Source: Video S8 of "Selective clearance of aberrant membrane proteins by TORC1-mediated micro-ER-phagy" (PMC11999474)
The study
The authors ask what happens to misfolded or excess endoplasmic reticulum (ER) membrane proteins in budding yeast under normal growth and stress, using mutants in which such proteins accumulate.

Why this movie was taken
To follow one cell closely in a mutant comparison. If it is Video S8, the cells are doa10Δ vps27Δ (lacking an ERAD ubiquitin ligase and an ESCRT subunit), imaged live about 30 min after adding 200 nM rapamycin. Green is Deg1-Vma12-GFP, a misfolded ER membrane protein; magenta is FM4-64, which labels the vacuole (lysosome) membrane; overlap looks white. It is a 3D view from two-laser confocal stacks, 5 s apart. In a related video the green channel is switched on and off, so green changes here may be display only. The authors added the white arrowhead. Single panel, no clock; scale bar 2 µm.

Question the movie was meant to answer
How do the vacuole membrane and the GFP protein behave relative to each other over time in these cells?

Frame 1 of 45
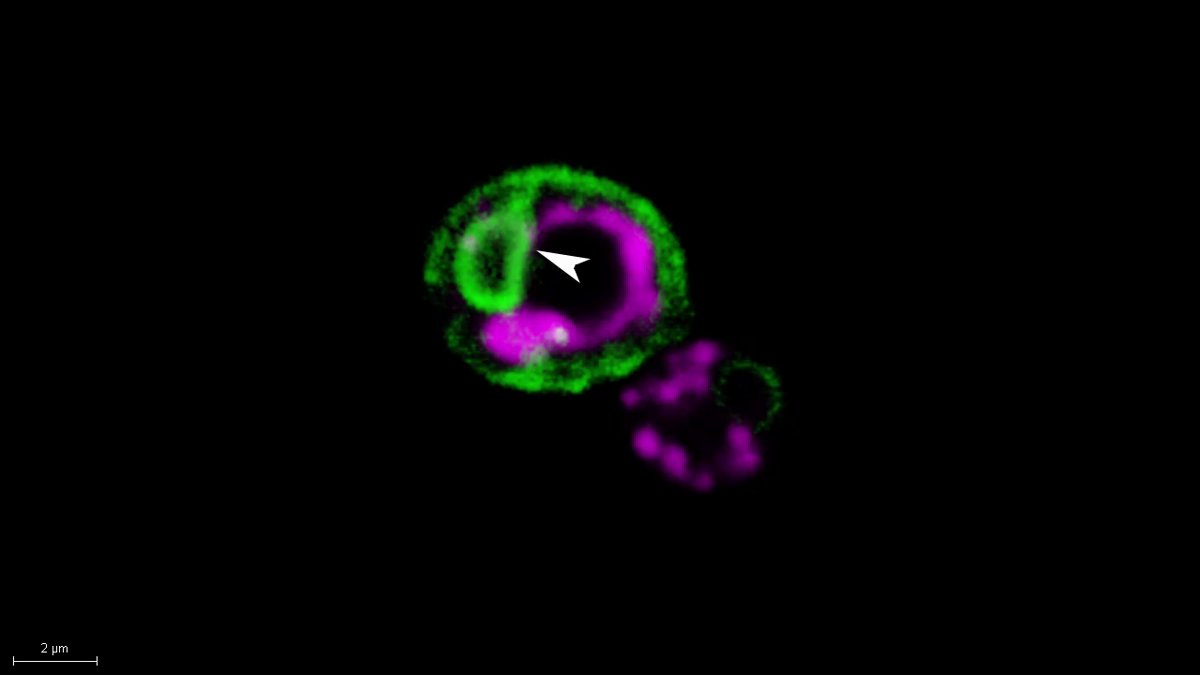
This budding yeast cell holds a misfolded membrane protein, Deg1-Vma12-GFP, throughout its ER, and the experiment asks whether that protein can reach the vacuole for destruction. Normally Doa10, a ubiquitin ligase, marks such proteins for extraction and proteasomal degradation. If the strain is doa10Δ vps27Δ, that route is blocked, and loss of Vps27, an ESCRT-0 subunit, impairs endosomal sorting and possibly ESCRT-dependent engulfment of ER by the vacuole membrane. Rapamycin inhibits TORC1, mimicking starvation; in other work it triggers microautophagy of vacuole membrane proteins that depends on Vps27 (PMC6744375).

At present most of the protein remains in the ER: it outlines the nuclear envelope as a closed ring and the cortical ER beneath the plasma membrane, with a bridge joining the two. FM4-64 marks one large vacuole whose lumen has almost no GFP, so there is little sign of delivery there. The arrowhead marks where the nuclear envelope abuts the vacuole, probably a nucleus–vacuole junction. FM4-64 looks faint here only because bright GFP covers it: the authors' companion view of this same cell, with GFP hidden, shows continuous vacuole membrane along the contact, thinner than the opposite wall. A small FM4-64 body also lies against the nuclear envelope on its side away from the vacuole. An intensely stained lobe beside the vacuole could be the swollen class E endosome known from vps27 mutants, or another vacuolar lobe. A GFP spot overlaps it, but one view cannot distinguish uptake from ER lying against it. A neighbouring cell has scattered FM4-64 compartments and only a faint GFP ring, probably its nuclear envelope.

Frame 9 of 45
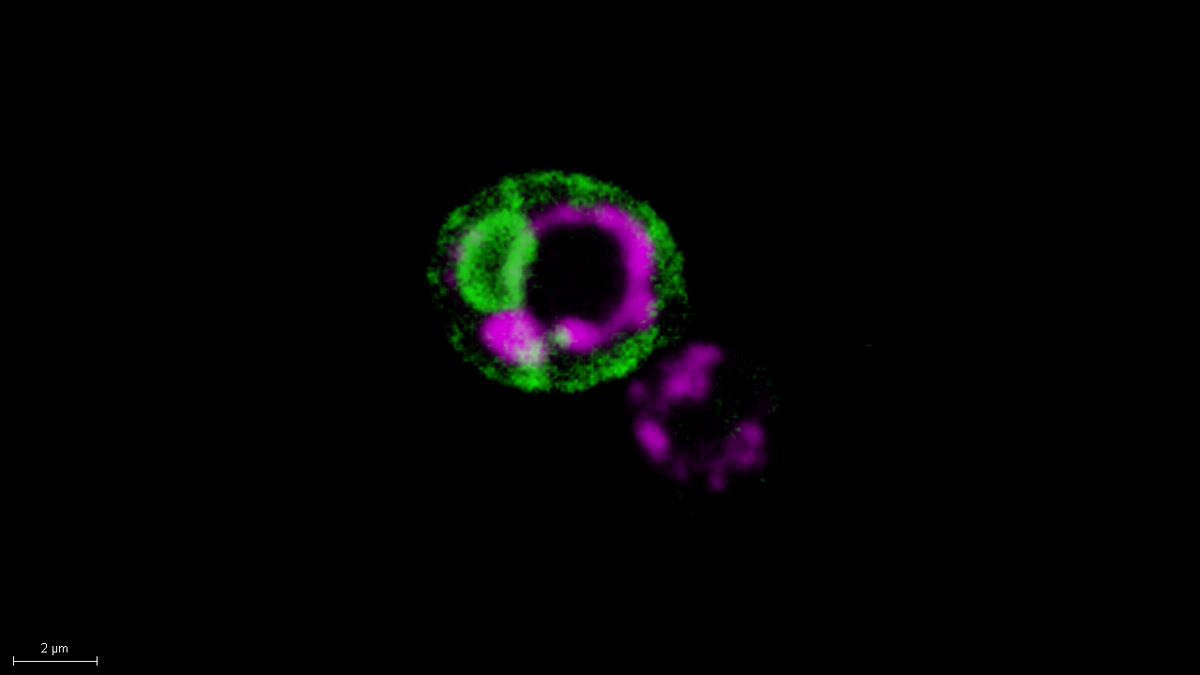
The intensely stained membrane beside the vacuole remodels within about 15 s while the misfolded protein stays largely in the ER. The FM4-64-rich lobe first narrows at a waist, then between 10 and 15 s resolves into two bodies with a gap between them. This could be fission of an endosome or vacuolar lobe, or two touching compartments drifting apart or tilting. The GFP spot hardly moves, about 0.1 µm per 5 s step, and now lies at the gap, on the edge of one body. That weakens the idea that it was already enclosed, and it may be ER or an ER-derived structure held against the membrane.

At the nucleus–vacuole contact, the nuclear envelope still presses on the vacuole, and more of the FM4-64 along it shows through the GFP. Most of this is probably fading GFP uncovering membrane that was already there, rather than new contact. The vacuole lumen remains dark, giving no visible evidence of uptake. The cortical ER's dimmer, grainier GFP is more likely bleaching than degradation.

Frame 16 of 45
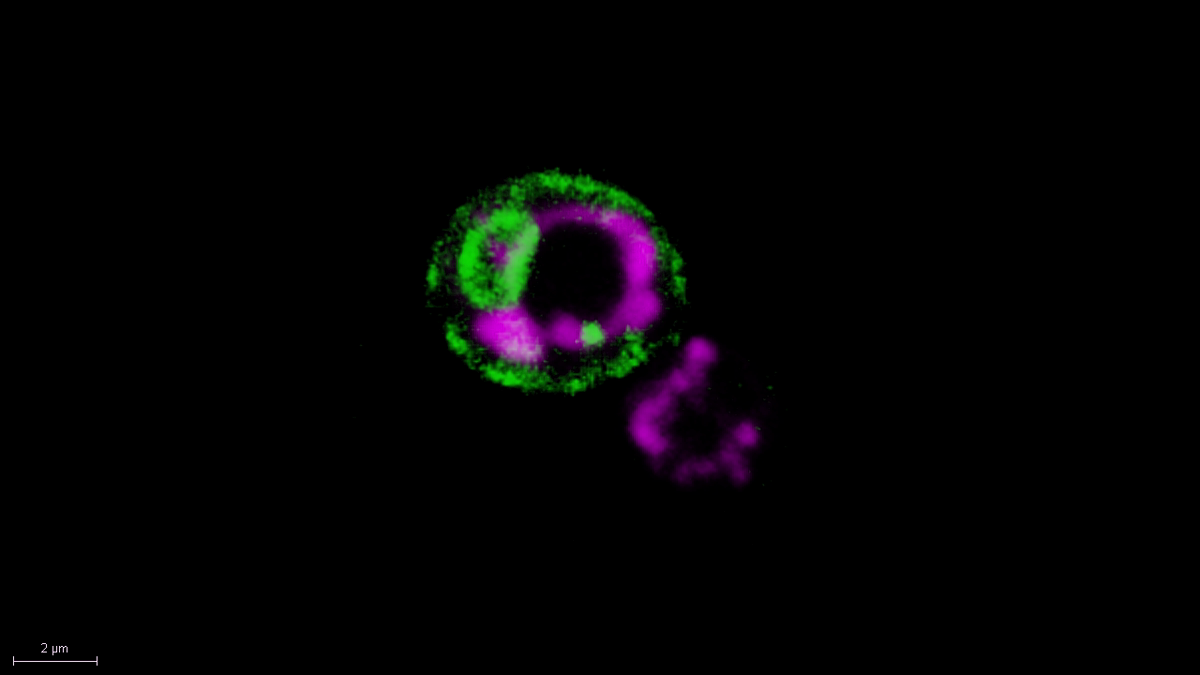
The GFP spot is mobile along the vacuole surface. Between 20 and 25 s it is lost from the gap between the two FM4-64-rich bodies and a spot appears on the far side of the smaller one, where it stays. If this is one structure, it moved about 0.8 µm in a single 5 s step with no intermediate position caught, so its identity across the jump is not certain. The spot stays compact and is, if anything, brighter while the cortical ER around it thins, so it is probably a discrete ER whorl, ER-derived fragment or cluster of the misfolded protein, tethered to the vacuole membrane. It does not enter the dark lumen, so this shows attachment or docking, not uptake.

The smaller body rounds up and the gap narrows again, so the earlier separation looks more like compartments shifting than fission. The larger lobe keeps a diffuse GFP overlap, from either protein in its membrane or ER lying across it. The FM4-64 body on the far side of the nuclear envelope grows faint between 25 and 30 s, as an FM4-64 patch appears roughly 0.7 µm away inside the nuclear-envelope ring, joined to the vacuole contact. One body may have crossed above or below the nucleus, or a lobe of the vacuole may have extended there.

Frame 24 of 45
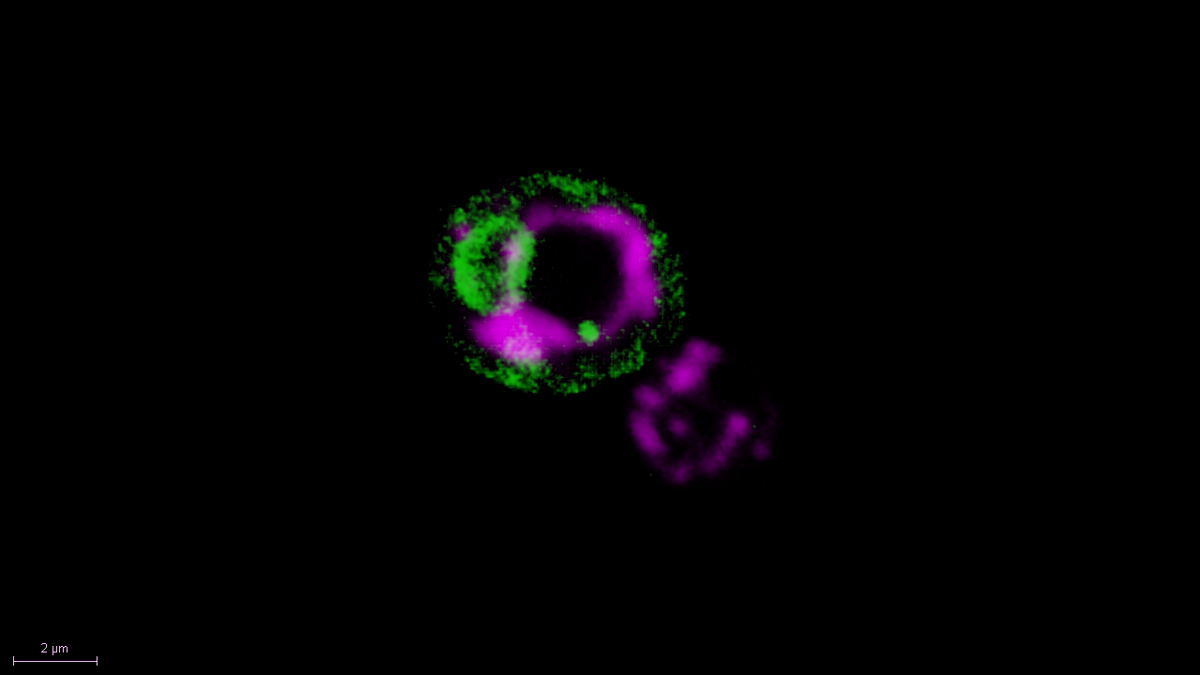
The spot of misfolded protein is now held on the vacuole rather than travelling along it. Over 15 s it shifts only about 0.1 µm and stays compact while the membranes beside it reshape. The smaller FM4-64 body spreads out and by 40 s joins the larger lobe as one wedge tapering toward the spot. This may be fusion, but after the earlier waist and gap it could equally be one lobed compartment changing shape or tilting. A bulge elsewhere on the vacuole also flattens late in the interval, so the membrane is flexible.

The spot sits in line with the thin vacuole rim, possibly in a shallow pocket. No FM4-64 ring closes around it, although bright GFP can hide membrane beneath it, and the lumen stays dark. Stable docking fits better than completed uptake. If Vps27 is missing, a stalled engulfment step is a possible explanation, though not shown here.

The FM4-64 patch inside the nuclear-envelope ring settles into the vacuole contact by 35–40 s as a bright bead. A separate FM4-64 body lies at the far side of the nuclear envelope, so at least two mobile compartments may surround the nucleus.

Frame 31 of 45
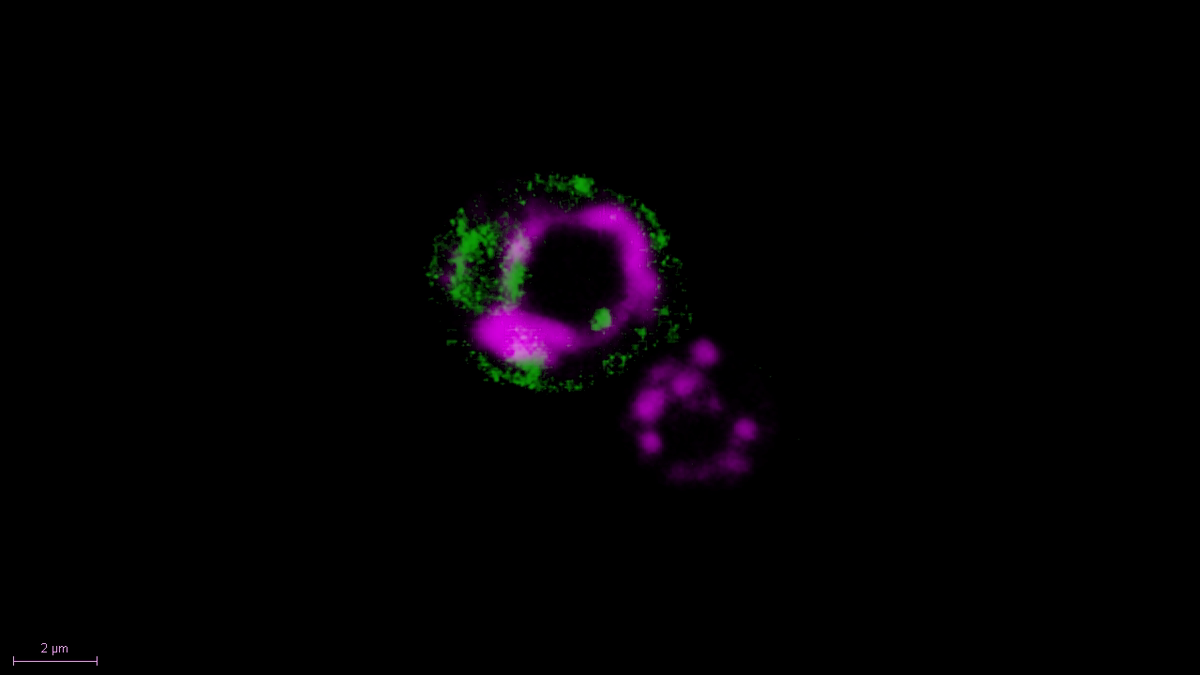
The spot of misfolded protein is moving again along the vacuole, so its earlier stillness was a pause rather than fixed anchoring. It slides along the rim for about 10 s, then shifts about 0.2 µm toward the lumen in the last 5 s, about 0.4 µm overall in 15 s. FM4-64 membrane now passes on its outer, cytoplasmic side, leaving the spot about 0.25 µm inside the line of the rim. That is what an inward pocket or a vesicle just inside the vacuole would look like, so the case for engulfment strengthens. However, no membrane neck or enclosing ring is resolved, and a spot lying above or below the curved vacuole could project the same way.

GFP breaks up across the nuclear envelope and much of the cortical ER within seconds. Bleaching near the display threshold explains this better than wholesale ER loss. The spot outlasts them, consistent with locally concentrated protein. The vacuole lumen otherwise stays dark, so there is no sign of bulk delivery.

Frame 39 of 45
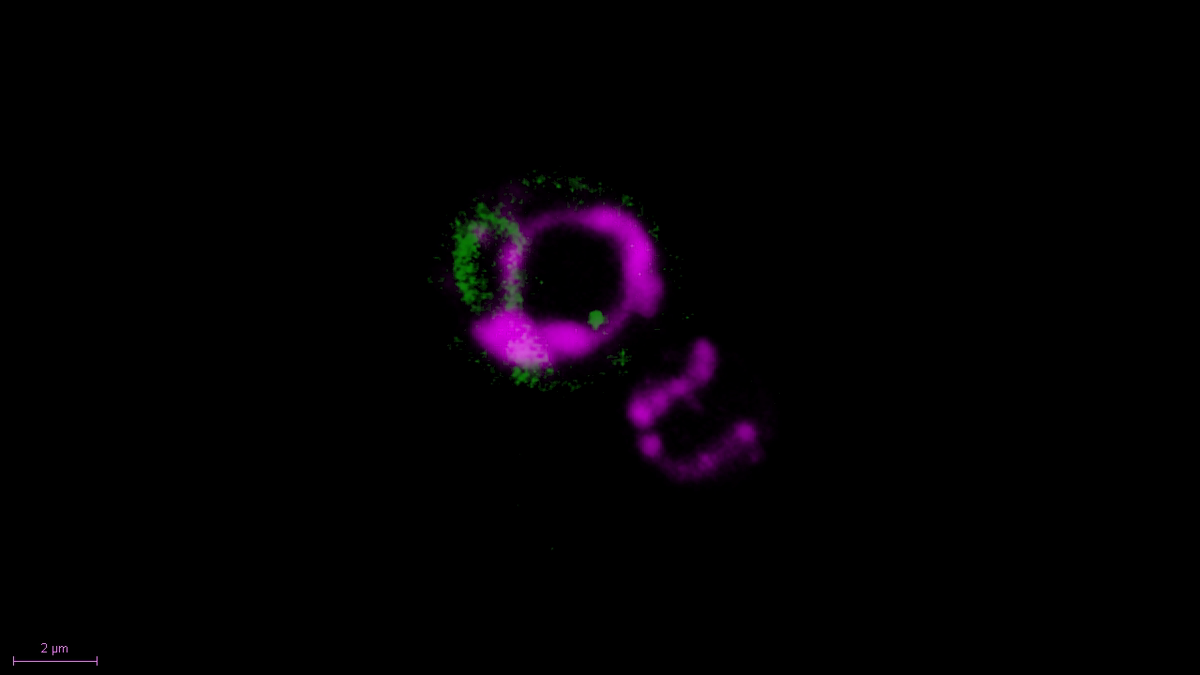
The spot of misfolded protein stays just inside the vacuole rim, shifting only about 0.15 µm over 15 s, with FM4-64 membrane still on its cytoplasmic side. Such confinement fits a pocket or a vesicle tethered to the wall better than free drift in the lumen, but no enclosing ring or neck is resolved, so completed uptake remains unproven.

The FM4-64-rich wedge again shows two lobes with a shallow notch. That weakens the earlier fusion reading; adhering or lobed compartments are more likely.

The nuclear envelope reads as a ring again, flattened against FM4-64-lined membrane, so its apparent break-up was signal noise. Cortical ER keeps fading, probably by bleaching, while the lumen stays dark, with no sign of bulk delivery.

In the neighbouring cell, separate FM4-64 bodies line up into a continuous, beaded band. They had formed a similar band at 30 s and then come apart into beads, so reversible alignment of clustered compartments fits better than fusion.

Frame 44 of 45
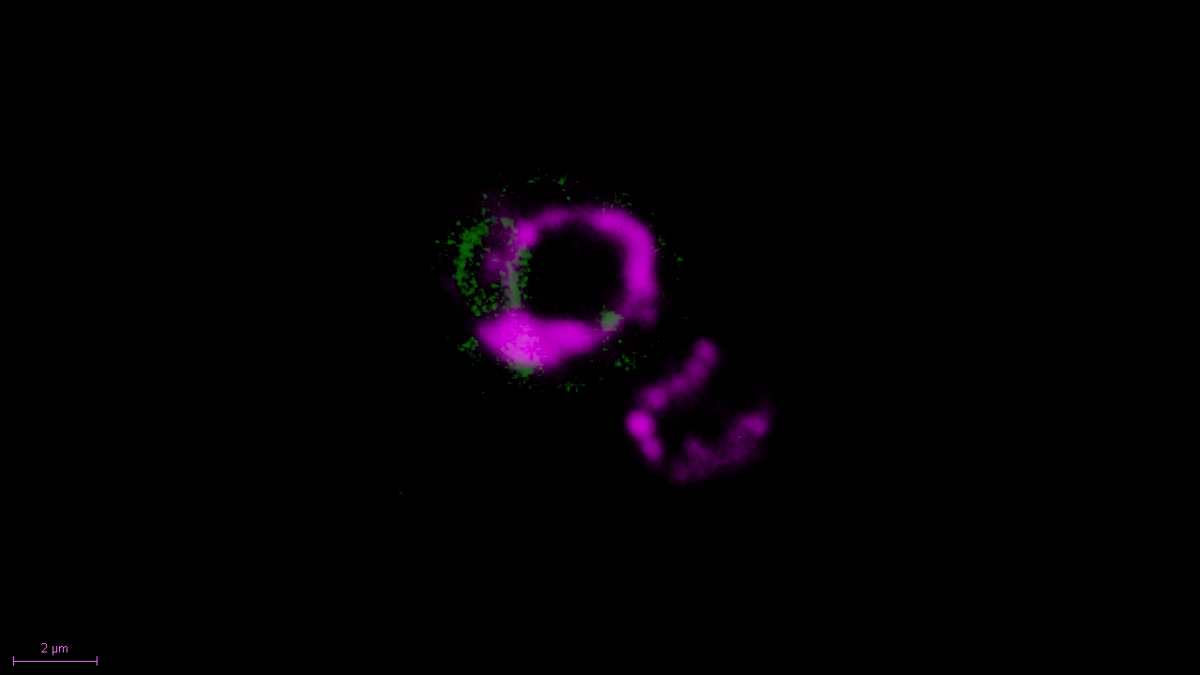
The spot of misfolded protein slides back into line with the vacuole rim, about 0.3 µm over 10 s. It now overlaps FM4-64 in the thin rim stretch between the wedge and the thicker vacuole wall. The membrane on its cytoplasmic side has become hard to see, so the earlier case for a pocket or a vesicle just inside the lumen weakens. The overlap could mean wrapping by vacuole membrane, surface docking or mere superposition. Movement that follows the rim while the lumen stays dark fits continued membrane association, without showing completed uptake.

At the nuclear contact, FM4-64 thins while GFP persists, and FM4-64 signal concentrates at one end and over the nucleus. GFP is now too dim to be hiding more of the membrane than before, so membrane there is probably shifting or tilting.

In the neighbouring cell, one gap between FM4-64 bodies closes while beads elsewhere in the band stay distinct, favouring rearrangement of clustered compartments over wholesale fusion.

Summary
Budding yeast normally clears misfolded ER membrane proteins through ubiquitin-dependent extraction and proteasomal degradation, or by delivery to the vacuole. If this is doa10Δ vps27Δ, a major ubiquitin ligase route is missing and ESCRT function is impaired, while rapamycin induces autophagy. The file repeats each image, so its 45 frames hold 18 time points 5 s apart, spanning 85 s; a companion video of this cell carries the matching clock for the first three.

At 0 s, Deg1-Vma12-GFP fills the nuclear envelope and cortical ER, and FM4-64 outlines one large vacuole with a dark lumen. A compact GFP spot shifts about 0.8 µm along the vacuole surface between 20 and 25 s, if it is one structure. It stays nearly still from 30 to 45 s, slides to the rim's inner edge by 60 s, remains there to 75 s, then realigns with the rim by 85 s. Meanwhile the adjacent FM4-64-rich lobe narrows, separates, rejoins and becomes notched, as expected of flexible, clustered or lobed membranes. The nuclear envelope stays against the vacuole throughout. GFP fades across the ER, probably by bleaching, so the loss cannot be read as degradation.

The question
The movie answers this partly. Vacuole membrane and misfolded protein stay closely associated, but no completed uptake is shown. Most GFP is in nuclear envelope and cortical ER beside the vacuole, and the lumen never visibly fills. Vacuole membrane lines the nuclear contact from the start: it looks faint at first because GFP covers it, and with GFP hidden it is continuous, so the growing overlap there is at least partly uncovering. An FM4-64 bead then moves into the contact by 35–40 s, and the membrane signal shifts to one end by 85 s. The spot follows the rim at 30 and 45 s, lies about 0.25–0.4 µm inside it at 60 and 75 s, and returns close to it at 85 s. This fits docking or an incomplete pocket. One projected view of one cell cannot separate these from superposition, or attribute the behaviour to the mutations or rapamycin.

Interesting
1. The GFP spot alternates between moving and pausing on the vacuole and outlasts much of the cortical ER signal. It may be an ER whorl, fragment or protein cluster tethered there; in other work, ER whorls enter the vacuole by invagination of its membrane (PMC4163648). Vacuole association is fairly secure, identity is not, especially across the 20–25 s jump. Faster imaging, correlative electron tomography, a second ER marker and photobleaching of the spot could test identity and connection to the ER.

2. A diffuse GFP patch persists over the FM4-64-rich lobe from the first images to the end, despite membrane reshaping. Equally bright vacuole membrane elsewhere has almost no GFP, so simple dye bleed-through is unlikely. It could mark a stable ER contact, or misfolded protein within an endosomal or vacuolar membrane. Confidence is moderate for persistence, low for cause. Endosome and ER-tether markers, super-resolution imaging and VPS27 restoration would help.

3. FM4-64 bodies move around the nucleus. One sits on the side of the nuclear envelope away from the vacuole until 25 s, then fades as a patch appears inside the ring by the vacuole contact. A vacuolar or endosomal compartment may be passing over the nucleus. Invagination is less likely, and confidence is low. Full z-stacks with a nuclear-pore marker, with and without Nvj1, would test geometry and dependence on the nucleus–vacuole junction.

